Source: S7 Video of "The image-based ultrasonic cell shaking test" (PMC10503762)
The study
The authors develop a method in which cultured human osteosarcoma cells (MG-63) are seeded on a transparent PMMA (acrylic) strip glued at one end to a 20 kHz sonotrode. The strip is tuned to resonate lengthwise, and the cells are filmed through a microscope with an ultra-high-speed camera.

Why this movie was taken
It is one of three videos of cells next to a scratch made in the PMMA; the scratch (the textured band at the right) is a reference for substrate motion. Single panel, greyscale transmitted light from a pulsed laser, 40x phase contrast objective, no fluorescent marker. Faint rings are an optical interference artefact. The stated settings are 20% sonotrode power, 500,000 frames per second (2 µs apart, one vibration cycle about 50 µs) and 128 images per recording; this file has 60 frames, and which part of the recording they cover is not stated. Stated scale about 0.8 µm per pixel. No clock or scale bar is visible.

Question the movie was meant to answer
During ultrasonic vibration, how does the motion of the cells, and of different parts of a cell, compare with that of the scratched substrate?

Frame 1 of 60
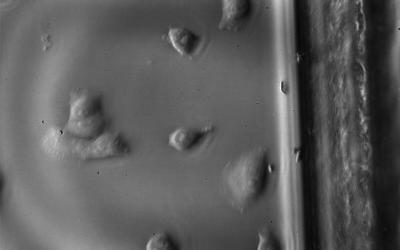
These MG-63 osteosarcoma cells are anchored to stiff acrylic, and the experiment asks how faithfully shaking is passed from that substrate up through a soft cell body. Adherent cells like these generally grip through integrin adhesions, which bind proteins adsorbed on the plastic and connect to actin inside. When the strip moves lengthwise, the basal face should be driven directly, while the nucleus and upper cytoplasm follow through the viscoelastic cytoskeleton. At 20 kHz, water is dragged along only within about 4 µm of a moving surface, so taller regions probably push against nearly still medium and could lag or shear. At the stated rate, 60 frames span roughly 120 µs, or little more than two cycles. That is far too short for crawling or adhesion remodelling, so any motion will be essentially passive mechanics.

Here the cells are sparse and attached-looking, some compact, one drawn into a tapered process toward the scratch, and a broader one beside its edge. Two or more cells abut in a cluster, where neighbours may load one another. Their outlines look intact, with no obvious blebbing or detachment. The scratch, fixed in the plastic, provides the substrate reference; a single frame cannot reveal whether vibration is already under way, or its phase.

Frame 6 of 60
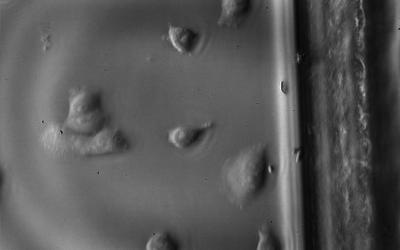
The vibrating acrylic is carrying the attached cells along with it, so the strip was already moving, but the cells do not all follow it equally. From frame 1 to 6 the scratch texture moves about 3 µm parallel to its length, and the broad cell and the cluster's upper cell keep pace. Specks that stay put, presumably on the optics, rule out a camera shift. At the stated rate this takes about 10 µs, a fifth of a cycle, so it is one partial stroke and too brief for any active cell response.

In the tapered cell, the thin tip travels about 2.9 µm while the rounded body covers only about 1.8 µm, and the compact cell covers about 1 µm. This is what would be expected if flat margins are driven directly and a taller, nucleus-bearing part is held back by inertia, drag and a soft cytoskeleton. One stroke cannot separate a delay from a smaller excursion; a turning point would. The cluster's neighbours stay in contact and all outlines remain intact, so adhesions appear to hold.

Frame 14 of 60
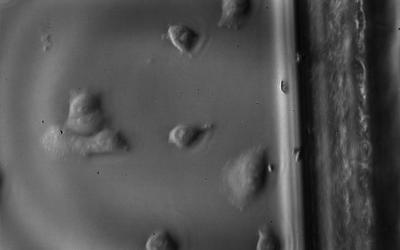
The vibrating acrylic has reversed, and the attached cells turn back at different times. The scratch reaches its extreme between frames 8 and 9 and has returned about 2 µm by frame 14, while the fixed specks stay in place. The broad cell beside the scratch and the cluster's upper cell turn within about a frame of it and return most of the way with it. At the stated rate this interval spans about 16 µs, a third of a cycle, and a slow turn followed by a quicker return fits sinusoidal driving.

Reversal is a demanding test, because the plastic's acceleration peaks there and a loosely coupled body turns late. The tapered cell's rounded body does so: it keeps advancing until about frame 11 or 12, roughly 6 µs after the plastic, so by frame 14 its tip has come back about 1 µm and its body only about 0.3 µm. The compact cell turns later still, near frame 13. Their adhered margins are probably dragged back first, and the softer, thicker interior follows through viscoelastic shear.

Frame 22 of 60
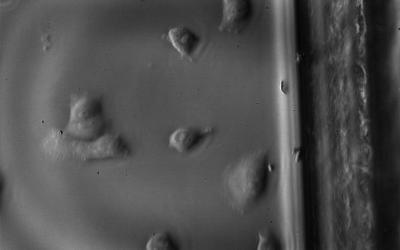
The acrylic completes its return stroke and reaches the opposite extreme near frame 21, while the thicker cell bodies run on past it. The scratch covers about 3 µm from frame 14, mostly by frame 19, and then moves only about 0.2 µm to frame 22. Its two turning points lie about 12.5 frames apart, or 25 µs at the stated rate, matching half of a 20 kHz cycle. The broad cell slows almost with the plastic.

The tapered cell's rounded body still travels about 1 µm between frames 19 and 22, and the compact cell's interior about 0.8 µm, in the old direction. Delayed turning at both ends of the stroke fits a body coupled to its adhered base through a soft, damped cytoskeleton. For a sinusoid of about 2.7 µm amplitude, acceleration at the extremes is roughly four thousand times gravity. Outlines stay intact and neighbours still touch, probably because each cell's small mass keeps the load within what its adhesions can bear.

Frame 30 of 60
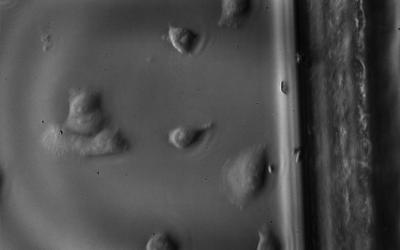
The acrylic has reversed again and is driving the attached cells into the next stroke, with the thicker bodies falling well behind. After a slow start around frames 22 to 23, the scratch moves about 4 µm along its length by frame 30, back in the frame 1 to 6 direction, and the broad cell and the cluster's upper cell travel almost as far.

In the tapered cell, the thin tip covers about 3 µm but the rounded body only about 1.5 µm, so its process tilts. The compact cell's interior shows almost no net advance, because it ran on in the old direction until about frame 25, while its pointed margin moves more than 1 µm.

A likely cause is shear: flat, adhered margins follow the plastic, while inertia of the nucleus-bearing region and the surrounding medium hold it back. Human osteosarcoma cells average about 3 kPa over the nucleus and 4 kPa at the periphery in slow indentation (PMC6190040). At such stiffness a shear wave would need roughly 3 to 10 µs to climb a 10 µm cell, enough for a visible delay. Neighbours remain touching, with no detachment.

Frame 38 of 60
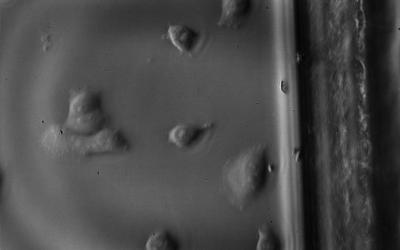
The tapered cell's body lags its own attachments, because the plastic turns before the soft cell above it does. The scratch creeps to the end of the stroke between frames 33 and 34, then starts back, and by frame 38 it is within about 0.5 µm of where it was at frame 30. The thin tip turns about a frame later and has also started back. The rounded body advances until about frame 36 or 37 and then holds, about 1.7 µm further along than at frame 30, so the process lies flatter. The compact cell's interior only stops advancing at about frame 38.

With the plastic at similar positions on opposite strokes, a rigidly coupled body would look the same in both. The difference therefore fits a phase lag, about 6 µs for the tapered body and 8 to 9 µs for the compact interior, probably from inertia and viscous shear in the thicker, nucleus-bearing region. Focus changes may contribute to how these contours look. No detachment is visible, so the deformation appears to be taken up within the cells.

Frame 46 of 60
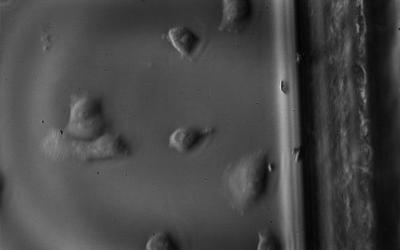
The attached cells complete a second return stroke with the acrylic, and their thicker regions again arrive late. The scratch moves almost 4 µm in the frame-14 direction, about two thirds of it by frame 42, and reaches this extreme at frame 46. The previous turn at this end came 25 frames earlier, so the repeat fits the stated 50 µs cycle.

The compact cell shows the lag well: its pointed margin has moved about 1.2 µm by frame 42 while its interior has moved only about 0.5 µm, then the interior comes after it, another micrometre by frame 46. In the cluster, the middle and free edge of the lower cell keep creeping, by almost 1 µm over frames 44 to 46, when the upper cell's centre has nearly stopped; the lower cell's far end, by contrast, follows the plastic. Because the lag recurs on the opposite stroke, shear of taller cytoplasm and nucleus over a driven base becomes likelier, although focus changes may still distort internal contours. Outlines and contacts persist, so no detachment or lasting deformation is evident.

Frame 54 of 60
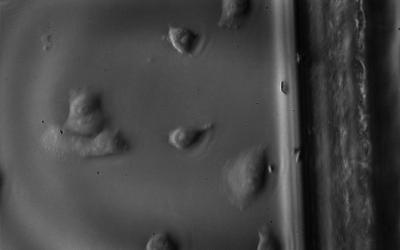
The acrylic has reversed again and drives the attached cells into another stroke along the scratch, while the thicker bodies fall behind. After a slow start around frames 46 to 47, the motion gathers speed through frames 49 to 54, and the scratch texture moves about 3.6 µm in the frame 1 to 6 direction while the fixed specks stay put.

In the tapered cell, the thin tip travels about 2.4 µm but the rounded body, which does not turn until about frame 49, only about 0.8 µm, so its process tilts steeply. The compact cell's interior shows almost no net advance. This repeats the shape described near frame 30, about one 50 µs cycle earlier at the stated rate. The recurrence makes random blur a poor explanation, although a focus change locked to the vibration could still contribute.

At most, these bodies part from the plastic by a little over 2 µm. If that is sheared across a cell about 10 µm tall, an assumed height, strain would be about a fifth. The return of the same shape one cycle later, with intact outlines and contacts, suggests largely recoverable viscoelastic deformation over adhesions that hold.

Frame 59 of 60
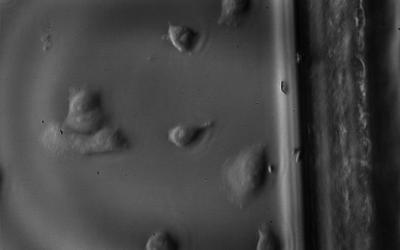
The acrylic slows to the end of another stroke, while the sheared cell bodies keep moving. The scratch continues about 1.7 µm in the frame 1 to 6 direction, mostly by frame 57, and turns between frames 58 and 59. This comes 25 frames after the turn between frames 33 and 34, again matching one 50 µs cycle at the stated rate. The broad cell slows with it.

In the tapered cell, the rounded body now advances about 2 µm, as far as its tip, so the process stays tilted: the tip is no longer gaining, but the body has not caught up. From frame 57 to 59, when the plastic moves only about 0.2 µm, this body still covers about 0.6 µm and the compact cell's interior about 0.5 µm. Both therefore overrun the plastic's turn, as a damped body above driven attachments should. The compact cell's pointed margin again moves further than its interior. Focus may contribute to these contours, but no detachment is visible.

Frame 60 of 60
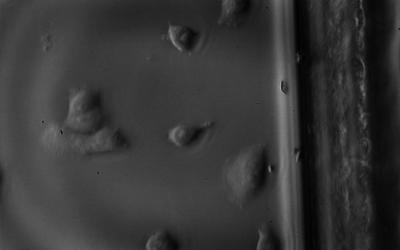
The acrylic has just passed its turning point and the thicker cell bodies have not. Over this 2 µs step the scratch texture begins to move back, by only 0.1 to 0.2 µm, as expected beside the extreme of a sinusoid, and the broad cell barely moves. The overall dimming probably reflects the laser illumination rather than a change in the cells.

The tapered cell's rounded body and the compact cell's interior still creep forward, each by about 0.2 to 0.3 µm, so cell and substrate now move in opposite directions. The step is small and rests on a dimmer image, but its sense and size match the same phase one cycle earlier, and it agrees with bodies that trail the plastic by several microseconds. The tapered process stays tilted, so the shear built up during the stroke has not yet relaxed. Outlines and cell contacts remain intact, with no visible detachment at the end of the movie.

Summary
These MG-63 cells behave as soft bodies on a driven base: adhesions pass the acrylic's motion into the thin margins, and it reaches the nucleus-bearing region through a viscoelastic cytoskeleton. At the stated 2 µs per frame, the movie covers about 118 µs. The scratch oscillates along its length with an amplitude of about 2.7 µm, turning near 15 µs (frames 8–9), 40 µs (21), 65 µs (33–34), 90 µs (46) and 115 µs (58–59). This matches the 50 µs cycle.

Some thicker bodies keep neither the phase nor the excursion of the plastic. The tapered cell's tip follows it within about 1 to 2 µs, but its body moves only about 0.6 to 0.7 times as far and turns 6 to 8 µs late. The compact cell's interior moves less than half as far and turns 8 to 10 µs late. The process therefore tilts and flattens each cycle, probably through inertia, viscous shear and drag from the medium. Outlines and contacts persist, and positions repeat after one cycle with no measurable drift, so the deformation appears recoverable. Active responses would be far slower.

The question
The movie answers most of it. All cells share the scratch's axis and period, while specks on the optics stay still. The broad cell, and the upper cell of the cluster, follow the scratch at about its full excursion with a lag of roughly 0 to 2 µs. The middle of the cluster's lower cell also covers the full excursion but lags 4 to 5 µs. The tapered and compact bodies lag most and move least. The clearest evidence is frame 38 against 54: the scratch is at nearly the same position on opposite strokes, but the tapered cell's body differs by about 2.2 µm and the compact interior by about 1.7 µm. The lag is already present in frames 1 to 6 and at the first turn (frames 9 to 14). Its dependence on height remains unresolved, and vibration-locked focus changes could bias the size of the lag, since contours rather than labelled structures were followed.

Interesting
1. Lag appears to vary with cell shape. The broad cell beside the scratch moves almost as one piece, whereas the tapered and compact cells shear visibly. In a companion recording (S8), well-spread connected cells also moved with the plastic, while in another (S1) one isolated branched cell lagged by several microseconds. Lower height or greater spreading may couple the nucleus more tightly to the plastic. Confidence is moderate to low, with few cells and no height measurement. Test: measure height by confocal microscopy, label nuclei, and track cells on micropatterns of different areas.

2. The tapered cell's lag falls steeply where its process joins the body, from about 8 to 3 µs within roughly 8 µm, and again at the body's opposite margin. These may be compliant zones around a poorly anchored nuclear region, and repeated loading could weaken the process over many cycles. In other human osteosarcoma cells, the nuclear region was softer than the periphery (PMC6190040). Confidence is moderate for the pattern, low for the consequence. Test: label actin and microtubules, disrupt each, and compare tilt and survival after long exposure.

3. In the cluster, the lower cell's middle trails the upper cell by about 3 µs, yet they stay touching, and the lower cell's far end does not lag. Their contact may carry cyclic shear of up to about 1 µm, or the cells may merely overlap. Confidence is low. Test: label cadherin, image in three dimensions, and repeat with calcium removed.

